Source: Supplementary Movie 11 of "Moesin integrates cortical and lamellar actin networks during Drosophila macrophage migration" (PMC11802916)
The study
The authors film macrophages (hemocytes) moving inside living Drosophila embryos and test what Moesin, a protein that links actin filaments to the plasma membrane, does in them.

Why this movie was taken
It is part of an analysis of cell shape relative to movement in randomly migrating hemocytes. Left panel, a control cell; right panel, a cell from a moesin mutant embryo (labelled Moesin Mut). Both express LifeAct-GFP, which labels actin, shown in inverted grey (darker means more signal); the background outside each segmented cell is removed. The magenta arrow is the instantaneous direction of motion. The black contour marks the part of the lamella (the flat sheet of the cell) on the side towards which the cell is moving. The thin pale line appears to be the dividing line, drawn through the nuclear centre perpendicular to the motion. There are 40 frames, about 5 s apart; the clock (min:s) runs from 00:00 to 03:15. Scale bar 10 µm.

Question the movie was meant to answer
How do cell shape, the arrangement of the lamella and the direction of motion behave over time in each cell, and do the two cells differ?

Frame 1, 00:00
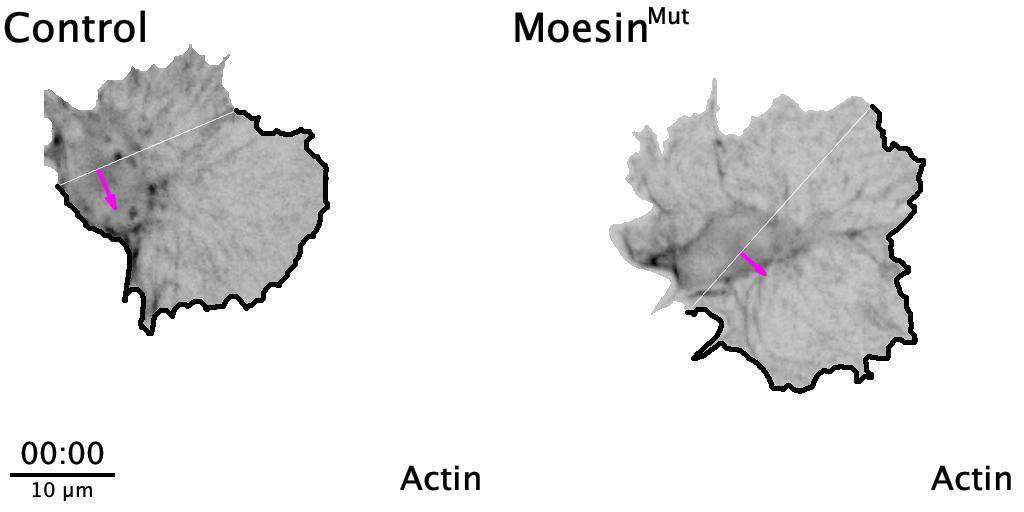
Each hemocyte moves by polymerising actin at the rim of a thin lamella, pushing the membrane outward. In these cells, other work shows that the network then flows back toward the cell body, where myosin II contracts and disassembly recycles it; coupling to the substrate turns that flow into traction. A lasting direction requires the lamella to be bigger or more productive on one side. Moesin, the fly's only ERM protein, when active, ties cortical actin to the membrane, and could restrain protrusion where attachment is strong. The comparison asks whether losing it changes how the lamella is arranged and how steadily the cell moves.

The control cell is already polarised: a broad fan of fairly uniform, fine actin extends about 15 µm from a cell body rich in actin puncta, and a second, smaller lobe persists behind the dividing line. Its motion points obliquely to the fan's main axis, so it may be turning, although its rear is cropped. The mutant cell also has an off-centre body, but its lamella splits into several lobes lying both ahead of and behind the line, with actin bundles between them and spiky projections at the rear. One frame cannot separate a genotype effect from a passing shape.

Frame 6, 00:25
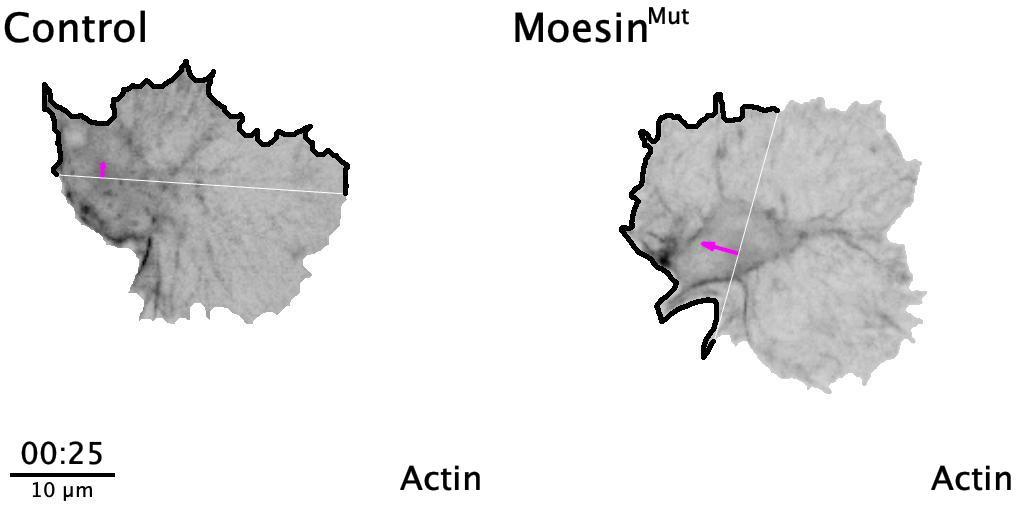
Over these 25 seconds the control hemocyte moves lamella from one side to the other. Its dominant fan's outer flank advances about 1.5 µm while the smaller lobe behind the body draws in by a similar amount, so spread area hardly changes. Actin texture in the fan flows inward at roughly 2 µm/min, near the 3 µm/min reported for these cells (PMC4398973), so rim assembly outpaces flow there. Puncta in the body fade as fine radial fibres become clearer. The nucleus drifts about 1 µm, obliquely to the fan's main axis, with two brief weak reversals. Arrows are drawn far longer than the steps, mostly 0.1–0.3 µm, so single ones are sensitive to tracking error.

The mutant's actin flows inward from its upper and lower lamellae at nearly 3 µm/min, yet its rims gain little net ground, so most new assembly is spent on flow. It fills notches between its upper-left spikes while other parts of that side pull back. Its lower lobe becomes rounder, bordered by a sharper actin bundle that may be under myosin tension, and the cleft between the lobes persists. Its arrows swing widely and its nucleus shifts less than 0.2 µm.

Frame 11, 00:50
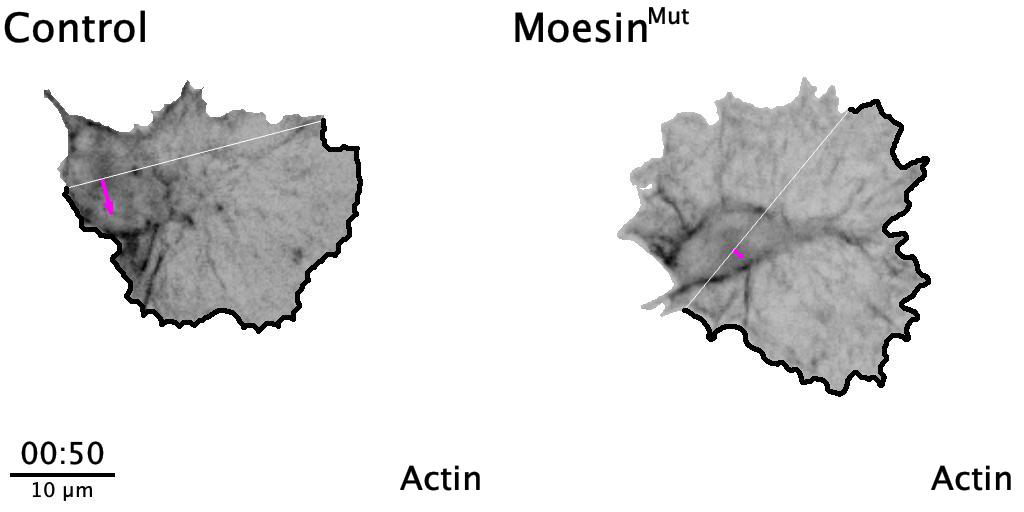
The control hemocyte becomes more one-sided while its nucleus stays almost still. The smaller lobe behind the body retracts nearly 3 µm, leaving a narrow peak and a thin strand at the rear that may still be adhered. The fan gains about 1.4 µm at its outer flank and up to 2–3 µm along the adjoining upper margin. New lamella also fills the notch where fan meets body. Thick parallel actin bundles sharpen there, beside the zone where actin flowing in from the fan's margins at about 3 µm/min converges, so gathering by flow and myosin is plausible, though darker signal could also be thicker cytoplasm. Direction does not yet follow this shape: the arrows swing widely and the net nuclear shift is about 0.1 µm.

The mutant fills the gap between its lower-left projections, so its lower lobe spreads past the bundle that had bordered it, and its upper rim pushes out. Long bundles flank the cell body, where the opposed flows from upper and lower lamellae meet. Its arrows stay leftward to upward before a weak final reversal, and the nucleus shifts about 0.8 µm that way, away from its larger lamellar area. Direction can thus hold for about 20 seconds without the lamella being biased to match.

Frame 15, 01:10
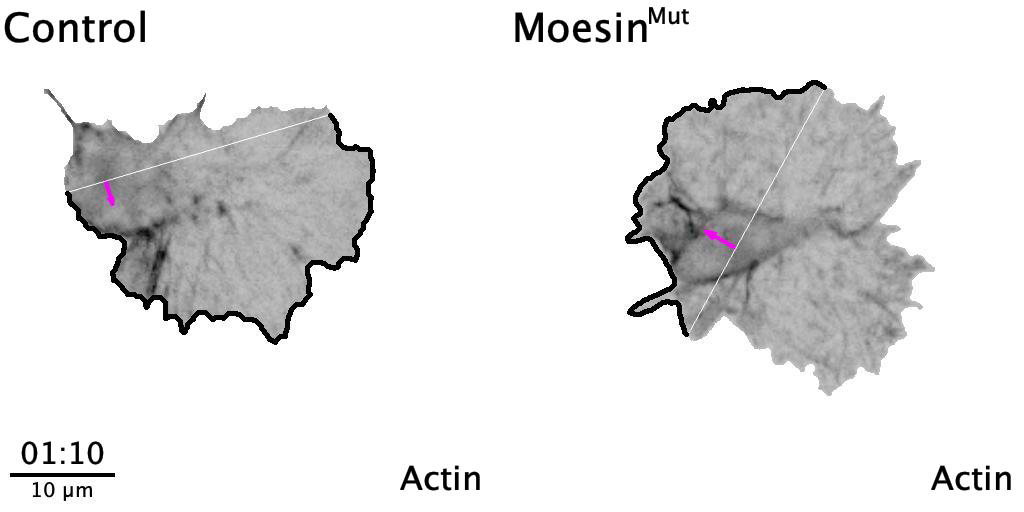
Both hemocytes keep rebuilding their edges around nuclei that shift under 0.4 µm, with gained and lost area nearly equal. In the control, the fan's outer flank gains about 1.3 µm and the lower tip extends, leaving a notch where the edge between them stalls. Actin just behind the outer flank now flows rearward at under 1 µm/min, slower than before, while the edge keeps its pace. Firmer coupling to the substrate would do this, although slight whole-cell drift could contribute. The lobe behind the body draws in another 1.5 µm, forming concave arcs between a persistent strand and a spike remaining from a wider protrusion, as expected if membrane under tension is held at adhesions. Bundles at the fan–body notch become more compact, which fits contraction, though myosin is not shown.

The mutant smooths its upper-left rim by filling notches, while its left edge pulls into a bay bordered by dense actin, isolating a thin projection. Beside it, a small lobe pushes out. A branched bundle nearby darkens, probably as filaments gather inward; its upper and lower lamellae still flow toward the body at about 3–4 µm/min.

Arrows swing widely in both cells, so the mutant's leftward run did not last; these are mostly back-and-forth nuclear steps, possibly tracking noise.

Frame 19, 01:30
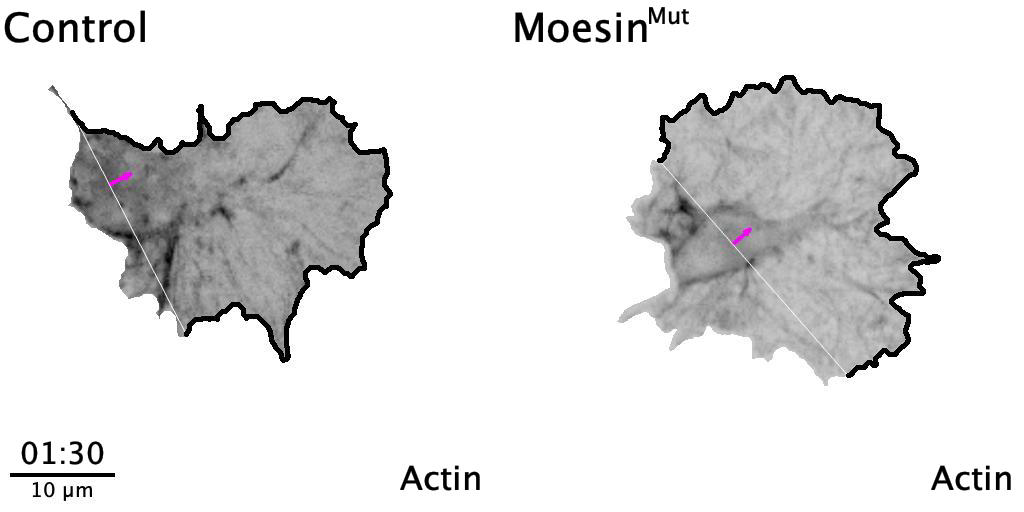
Both hemocytes still spread and retract around slow-moving bodies, but the control's motion begins to line up with its shape. Its fan gains 1–1.5 µm along the outer flank and upper margin, and after two sideways steps, three successive arrows point broadly into it. This would fit traction from the larger lamella drawing the body forward: actin behind the outer flank shows almost no rearward flow as the edge advances. The nucleus shifts by only about half a micrometre, so it remains tentative. A faint streak in the upper fan becomes a long, curved actin bundle reaching toward the central puncta, probably as flow converging from the fan's flanks, about 2.5 µm/min along the lower one, aligns and gathers filaments. The fan's lower edge pulls into arcs while its tip sharpens into a spike, suggesting retraction around a held point.

The mutant extends its upper rim slightly and fills lamella between its lower-left projections, while the lower lobe's far tip retracts. Actin by its small left lobe condenses into a knot, and the lower bundle beside the body fades at its far end. Lamella still surrounds much of the body, and its arrows keep switching.

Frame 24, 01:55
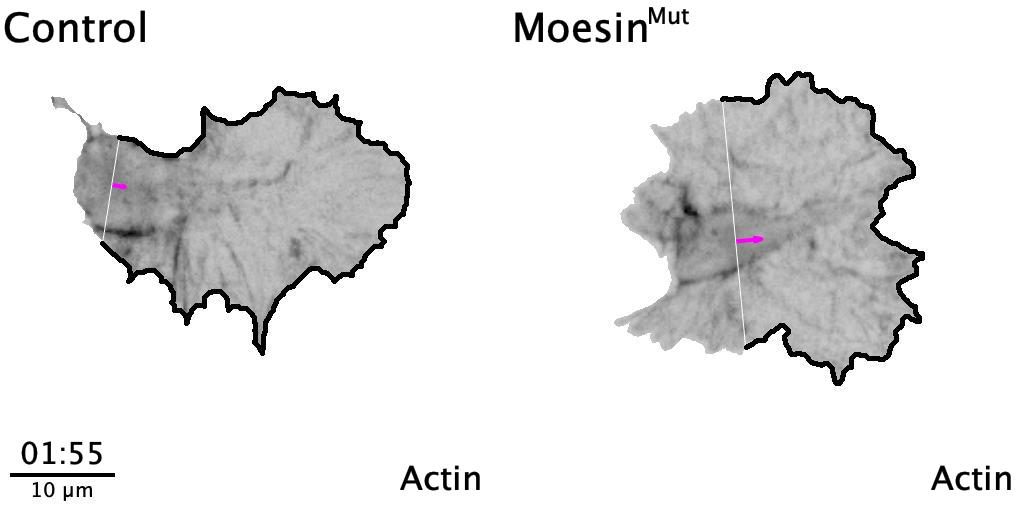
The control hemocyte consolidates its polarity: assembly carries the fan's outer flank forward by nearly 2 µm and fills its notches into a smooth convex front, while the ragged lobe beside the body shrinks. The margins flanking the body draw into taut concave arcs. The long bundle at the notch thins and pales as a transverse one stays dark within the body, and the curved fan bundle weakens along its distal arm as an inner segment aligns toward the body, fitting inward flow and contraction. Most steps point into the fan, with sideways or opposing ones at 01:45 and 01:50, but the nucleus advances only about 0.4 µm, so protrusion still leads translocation.

The mutant shifts lamella around its body instead. Its lower-left projections merge into a small ribbed lobe that spreads 1–2 µm. Next to it the lower rim retracts up to about 2 µm into a new cleft, and the opposite cleft deepens slightly. Its actin knot persists. The last four arrows turn steadily from upward to rightward, so its direction can persist briefly even with a multilobed lamella, though the net nuclear shift is under half a micrometre.

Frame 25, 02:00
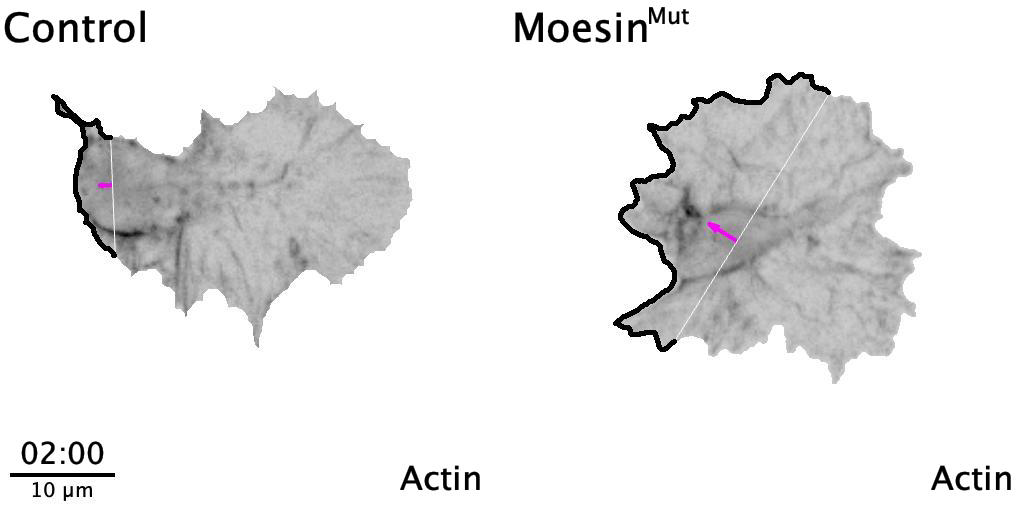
Both hemocytes reverse their instantaneous motion while their lamellae stay almost in place, so direction changes faster here than shape can. The control's arrow flips weakly away from its fan, yet the fan remains broad and convex and the flanking margins remain concave. Its polarity therefore survives a backward step, which probably reflects a small recoil of the nucleus or tracking error rather than repolarisation. The bundle at the notch is still a distinct line but paler again, and the curved fan bundle keeps only a faint outer arm, so both continue to weaken, whether by disassembly or as filaments are carried inward.

The mutant's brief rightward run also ends, its arrow swinging toward the small lobe and actin knot. That lobe barely enlarges and the knot looks slightly looser, so no new protrusion explains the turn. Its lower cleft deepens by about another 1 µm, while a small notch on the opposite rim partly fills. The main clefts and the bundles flanking the body persist.

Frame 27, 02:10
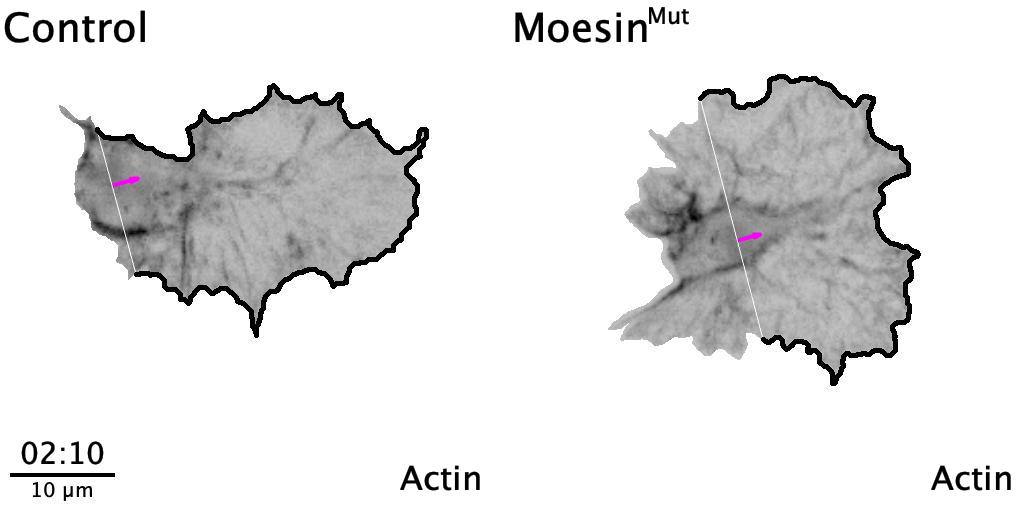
Both hemocytes turn back toward their larger lamellar areas within about 10 seconds, while each nucleus shows almost no net displacement, so nuclear jitter could still explain the switch.

The control keeps its fan. Its outer flank gains about half a micrometre and sends out a thin projection near the upper corner, while the upper margin beside the body becomes a sharper concave step. The trailing strand shortens slightly as the paler notch bundle persists, consistent with modest assembly in front and tension behind. The renewed step into the fan supports reading the 02:00 reversal as transient.

The mutant largely refills the lower cleft that opened by 01:55 and deepened by 02:00, so it was short-lived, although the opposite cleft remains. Its small lobe rounds up toward the neighbouring spikes as actin forms arcs around the darker knot, perhaps through folding or local contraction; the earlier loosening did not last. The lower bundle strengthens along the lobe edge toward its pointed tip, possibly aligned by tension between body and adhesion.

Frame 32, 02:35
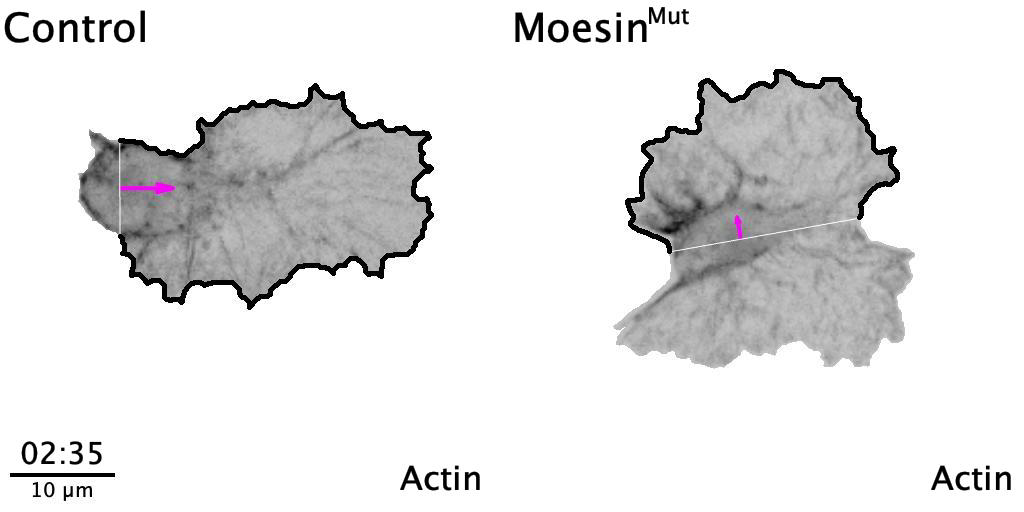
The control hemocyte now turns its polarity into a small forward movement. After one sideways step at 02:15, its arrows point into the fan and lengthen, and the nucleus shifts about 0.9 µm, mostly after 02:20. The trailing strand and the spike on the fan's lower margin each shorten by about 3 µm, while the lower outer flank fills forward. The broad front gains about 1 µm, most of it by 02:25, then slows just as the nucleus speeds up. This fits release of held points at the rear and side letting the body follow. The transverse body bundle fades late, possibly as its load is released, and a long bundle now reaches toward the fan's upper corner.

The mutant spreads without translocating. Lamella fills the notches between its small lobe and upper lamella and along its lower rim, while the opposite cleft deepens by nearly 2 µm. Its body becomes a waist between two large opposed lamellae whose actin flows toward it from both sides at about 2–3 µm/min, so their pulls may largely cancel: arrows swing from sideways to upward with a net shift under half a micrometre. The actin knot spreads into a looser band and a curved bundle still outlines the small lobe, so this lobe now looks more like spreading than the local contraction I suggested.

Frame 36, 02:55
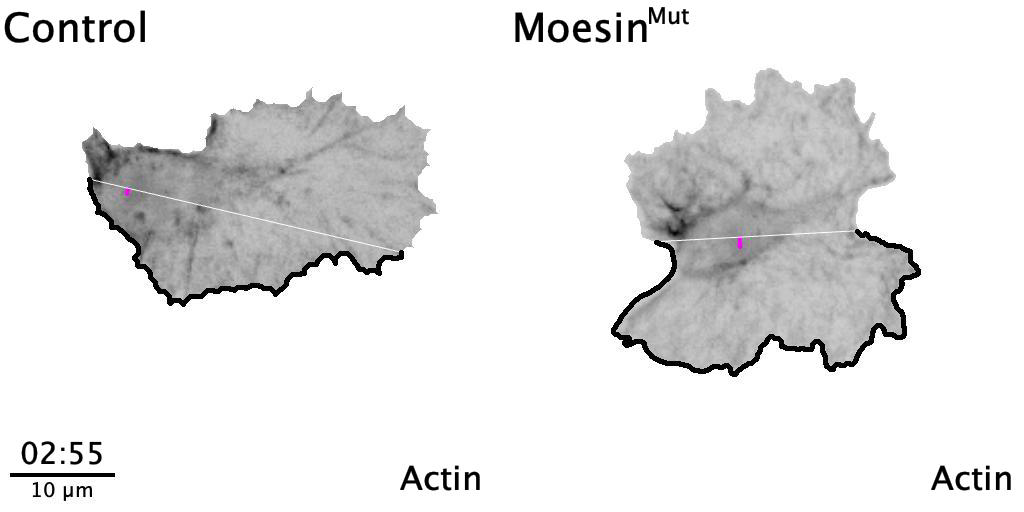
The control hemocyte carries its forward step to 02:45 and then stalls, as its rear catches up with a nearly stationary front. Its nucleus moves another 0.9 µm or so into the fan and the rear margin follows by about 1 µm, while the outer flank changes by only about half a micrometre. Actin behind that flank still flows rearward at about 2 µm/min, so assembly continues but now only balances the flow. The rounded rear margin is drawn into a straighter edge and actin concentrates at the upper rear corner, which fits contraction against a held point. Two short final steps turn sideways while the fan stays intact, so stalling does not mean lost polarity.

The mutant still stays put: its arrows flip between upper and lower lamellae with little net nuclear displacement, consistent with balanced pulls or tracking jitter. Its lower rim gains up to 1 µm while the cleft on the side opposite the small lobe widens. Actin aligns from the body into the projection above this cleft, probably under tension, as the lower bundle loses its distal arm. The loosened knot condenses again, so local contraction beside the small lobe, which I had set aside, remains plausible.

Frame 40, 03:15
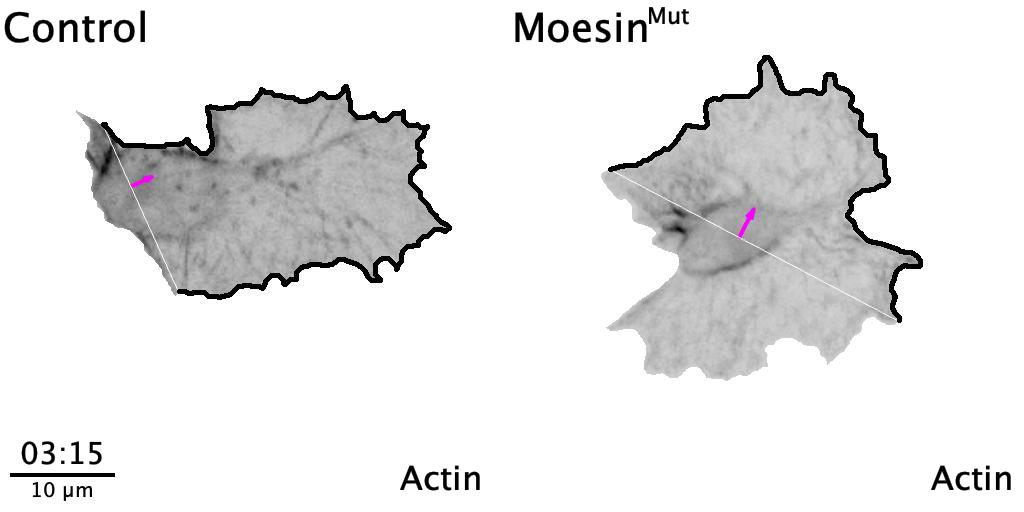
The control hemocyte keeps its polarity but hardly travels. Its arrows swing from sideways to along the fan, yet the nucleus shifts only about 0.25 µm, and the last two arrows are nearly identical in place and direction, so the final one adds little. Actin assembly pushes one corner of the outer flank into a point and fills the adjoining lower margin by about 1 µm, while the edge beside that point falls back into a bay, so the broad front stays where it was. The lower rear margin draws in slightly and dense actin stays at the upper rear corner beside a thin trailing strand, consistent with contraction against a lingering adhesion.

The mutant remodels without clear translocation. Its left margin pulls in around the actin knot, which resolves into two compact foci, favouring local contraction, while a projection above it lengthens. The bundle into the projection above the opposite cleft fades, so that alignment was brief. Tiny, conflicting arrows precede one longer upward step with no later frame to test it.

In this pair, the control's sustained asymmetry increasingly predicts motion; the mutant's opposed lamellae do not. One cell each cannot establish Moesin's effect.

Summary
Hemocytes extend a lamella by polymerising actin at its rim. Actin texture in both cells visibly flows inward at about 2–4 µm/min, as reported for these cells, where myosin II drives much of it (PMC4398973). Adhesion could turn that flow into traction, giving net movement when one side dominates.

The control begins with a dominant fan and a smaller lobe behind. From the start the fan's broad front advances at nearly 4 µm/min, until about 02:25, gaining about 9 µm (11 µm at its late pointed corner). The rear lobe draws in about 7–8 µm by 01:55 while total spread area barely changes. The nucleus follows late: it drifts obliquely about 2 µm by 01:55, then moves into the fan most clearly from 02:20 to 02:45 as the trailing strand and side spike shorten. Its total shift is about 3.5 µm.

The mutant assembles and flows actin at least as briskly, but on opposed sides, so its edges gain and lose similar ground. Its lower lamella gradually shifts from one end of the body to the other as clefts open and refill. By 02:35 two large lamellae are joined at the body. Its nucleus shifts only about 1.5 µm.

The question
The movie answers partly. In the control, shape, lamella and motion become aligned: the lamella's centre moves from about 9 to 13 µm ahead of the nucleus, and at 01:55, 02:35 and 03:15 over 90% of the cell lies on the side it moves towards. In the mutant that offset falls from about 4 to 2 µm, roughly half the cell lies behind the line on average, and at 01:10 it steps toward its smaller side. Net arrow movement is about 60% of the total in the control and 35% in the mutant. The cells therefore differ, consistent with Moesin helping to confine lamella to one side. Zebrafish cells lacking ERM function also lose directional persistence without losing speed (PMC2994655), whereas mouse macrophages tolerate ERM loss (PMC11535515). However, early control arrows also swing, many steps are within likely tracking error, the control's rear is initially cropped, and one cell per genotype cannot establish the cause.

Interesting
The control's front outruns its nucleus, so the distance between them grows from about 22 to 28 µm. Rear adhesions may hold the body until contraction or release lets it follow. The stretching is clear, the mechanism moderately likely. Imaging adhesion and myosin reporters together, or cutting the trailing strand with a laser, would test whether the nucleus then jumps forward.

Rearward flow behind the control's front drops below 1 µm/min from about 00:50 to 01:30 while the edge keeps advancing, then returns to about 2 µm/min as the front later stalls. A firmer clutch is possible, but slight drift is not excluded; confidence is moderate to low. An integrin reporter would test it.

In the mutant, actin bundles flank the body in most frames, and opposed flows from the two lamellae converge there. Gathering by flow is therefore sufficient to explain them, and I favour it; whether they also mechanically isolate the lamellae is unknown. Laser ablation of a bundle would test that, with many cells needed to show it is mutant-specific.

Actin beside the mutant's small lobe forms a knot, then arcs at 02:35 and two foci at 03:15. Local contraction is plausible, but membrane folding or engulfment of debris is possible; confidence is low. Membrane, myosin and phagosome markers in three dimensions would distinguish them.

